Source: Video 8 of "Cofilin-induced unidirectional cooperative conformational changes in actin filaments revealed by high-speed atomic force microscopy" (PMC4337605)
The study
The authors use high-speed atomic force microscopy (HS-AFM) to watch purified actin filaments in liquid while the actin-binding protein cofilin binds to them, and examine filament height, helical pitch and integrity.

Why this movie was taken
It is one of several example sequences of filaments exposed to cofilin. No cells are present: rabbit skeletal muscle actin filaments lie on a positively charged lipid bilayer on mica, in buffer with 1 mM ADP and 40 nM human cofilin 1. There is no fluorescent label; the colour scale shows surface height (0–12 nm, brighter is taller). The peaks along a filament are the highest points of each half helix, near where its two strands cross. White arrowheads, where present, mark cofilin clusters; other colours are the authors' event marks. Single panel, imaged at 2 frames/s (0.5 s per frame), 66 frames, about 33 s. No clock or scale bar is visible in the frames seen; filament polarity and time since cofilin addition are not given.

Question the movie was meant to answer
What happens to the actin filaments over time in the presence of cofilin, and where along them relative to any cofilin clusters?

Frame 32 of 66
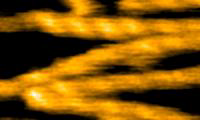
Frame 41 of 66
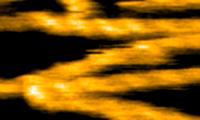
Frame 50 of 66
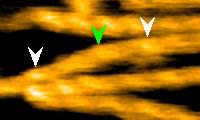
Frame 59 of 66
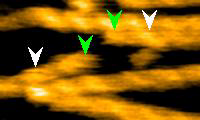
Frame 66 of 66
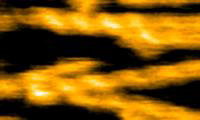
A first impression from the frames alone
The future break site is disturbed about 8 s before the filament severs. Seen: at frame 41 the filament has a ragged, displaced edge from about the later severing mark toward the outer cluster. It is smooth again by frame 43, may show a faint nick near the same place at frame 54, and has two facing ends by frame 57. Inference: this bare stretch may have been mechanically soft, partly cracked or locally detached for seconds while its height and pitch still looked bare. Severing would then have a hidden, reversible precursor instead of a single sudden rupture. A scan disturbance or a loose grip on the lipid could look the same.

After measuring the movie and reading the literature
One-frame jolt before severing, probably no precursor
In one movie, eight seconds before an actin filament breaks, a single frame shows the whole stretch around the later break shifted sideways by about 3 nm, but the shift is not centred on the break and similar raggedness was not more common overall at 11 other break sites, so it is probably an imaging-related wobble and not early cracking.

The decisive tests could not be run: there are no raw scan lines, no tip-force series and no matched cofilin-free movie. The cause of the disturbance is therefore inferred.

The question is whether an actin filament shows a reversible weakness at its future break site seconds before it severs with cofilin present. Something real is visible, in one frame of one filament. In frame 41, about 8 s before the gap appears in frame 57, the upper edge is displaced by about 3.5 px (about 3 nm), the largest excursion of frames 1-56, with row-to-row reversals near x 95. The later gap is darkest near x 100-105. The edge is back in frame 42. The suggested nick at frame 54 does not stand out.

The biological reading is weaker. The shift extends over the bare span, 4.4 px at the left, 3.1 px near the break and 4.1 px to the right. Block matching gives less on the right, but again the largest value is left of the cut. A crack or soft hinge would be expected to deform most at its own site. Neighbouring filaments hardly moved, so the span itself wobbled, or the tip briefly lost or pushed it. The ragged lines may lie near the break because the raster crosses the oblique edge there (inference); a match within 12 px has about a one in four chance.

A precursor should recur at other future break sites. In 11 severings from Videos 6, 7 and 9, strong streaks occurred in 35 of 241 site frames and 153 of 946 off-site bins (14.5% versus 16.2%), using a score that does find frame 41. The events are split: 6 of 11 lean towards the site and 5 away. Raw sideways shifts were similar, 9 of 251 versus 29 of 927. A version that subtracted common motion missed frame 41 and is not used. These data argue against a common precursor but cannot exclude a rare one. The cofilin-free sequence showed no shifts in 232 position-frames, but its scale and frame rate differ.

Before the break the filament also drifts upward and looks wider, more than its neighbours do. Tip blunting explains much of this, and loosening from the lipid remains possible.

The paper passages read report place and time of severing; Fig 6C omits frame 41. The nearest work, PMC11296705, proposes weakened bare actin beside clusters, which this event does not test.

Conclusion: a one-frame sideways excursion of a bare span, probably imaging-related. A hidden reversible crack is not supported and remains unlikely.

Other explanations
1. Reversible partial crack or soft site (reader): about 5%. For: within about 10 px of the cut, 8 s earlier; 6 of 11 other events lean weakly to the site. Against: displacement does not peak at the cut, the nick is not confirmed, and pooled site rates are not raised. 
2. Local lipid detachment freeing the bare span, which later helps it break: about 10%. For: the whole span moved; the upper edge at x 95 drifted from 49.8 (frames 37-43) to 46.4 (frames 51-56); apparent width grew more here (17.3 to 20.4 px) than in the middle filament (15.9 to 17.7) or upper filament (20.1 to 22.5). Against: much of the widening is shared, as tip blunting would give, and no wobble of the same size follows frame 41. 
3. Purely instrumental line glitch without filament movement: about 5%. For: row-level reversals; some void/edge rows of the upper region (rows 36-40) also give large apparent row shifts in frame 41, but similar ones occur at frames 39 and 42. Against: the right-hand clump rows stay within about 5 px and the upper filament block moves 0.5 px.

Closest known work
PMC4337605 (source, opened): classifies where filaments sever relative to clusters; nothing read there on a transient disturbance before severing. 
PMC11296705 (opened in part), the nearest: HS-AFM of bare half helices next to cofilin clusters, which fluctuate and are proposed to pass to a G-actin-like state that ends in severing. Same: a weakened bare state before severing is proposed. Different: twist and protomer spacing beside clusters, not a sideways jolt seconds before a break far from a cluster. 
PMC7961102 (opened in part): simulations of intermediate actin subunits with weakened contacts at cofilin boundaries. Same: weakened structure favouring fragmentation. Different: computational and at boundaries. 
What is left as new is one unreplicated one-frame excursion with an untested cause.

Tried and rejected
Whole-frame drift: removed by registration; the recentring jump of about 14 px at frames 22-23 was excluded. Whole-line jitter: not supported. Progressive widening as precursor: largely shared with neighbours, though greatest here. 
Break-site streak enrichment: absent when pooled; the same score does find frame 41 (97). 
Displacement comparison after subtracting each filament's common motion (1/251 site vs 17/927 off-site) is DISCARDED as evidence: in the main movie this measure gives 0 everywhere and misses frame 41. Only the raw measure finds it (3-4 px), and raw rates are similar, 9/251 vs 29/927. 
Caveats: arrowheads were masked; off-site bins within one frame are not independent; streak rates differ greatly between sequences; not every event in Video 9 was usable; break frames were read from height loss. In Video 7 the filament is already kinked at the site in frame 84, one frame before the stated time of 42 s; I treat it as the break itself, not as a precursor seconds earlier.

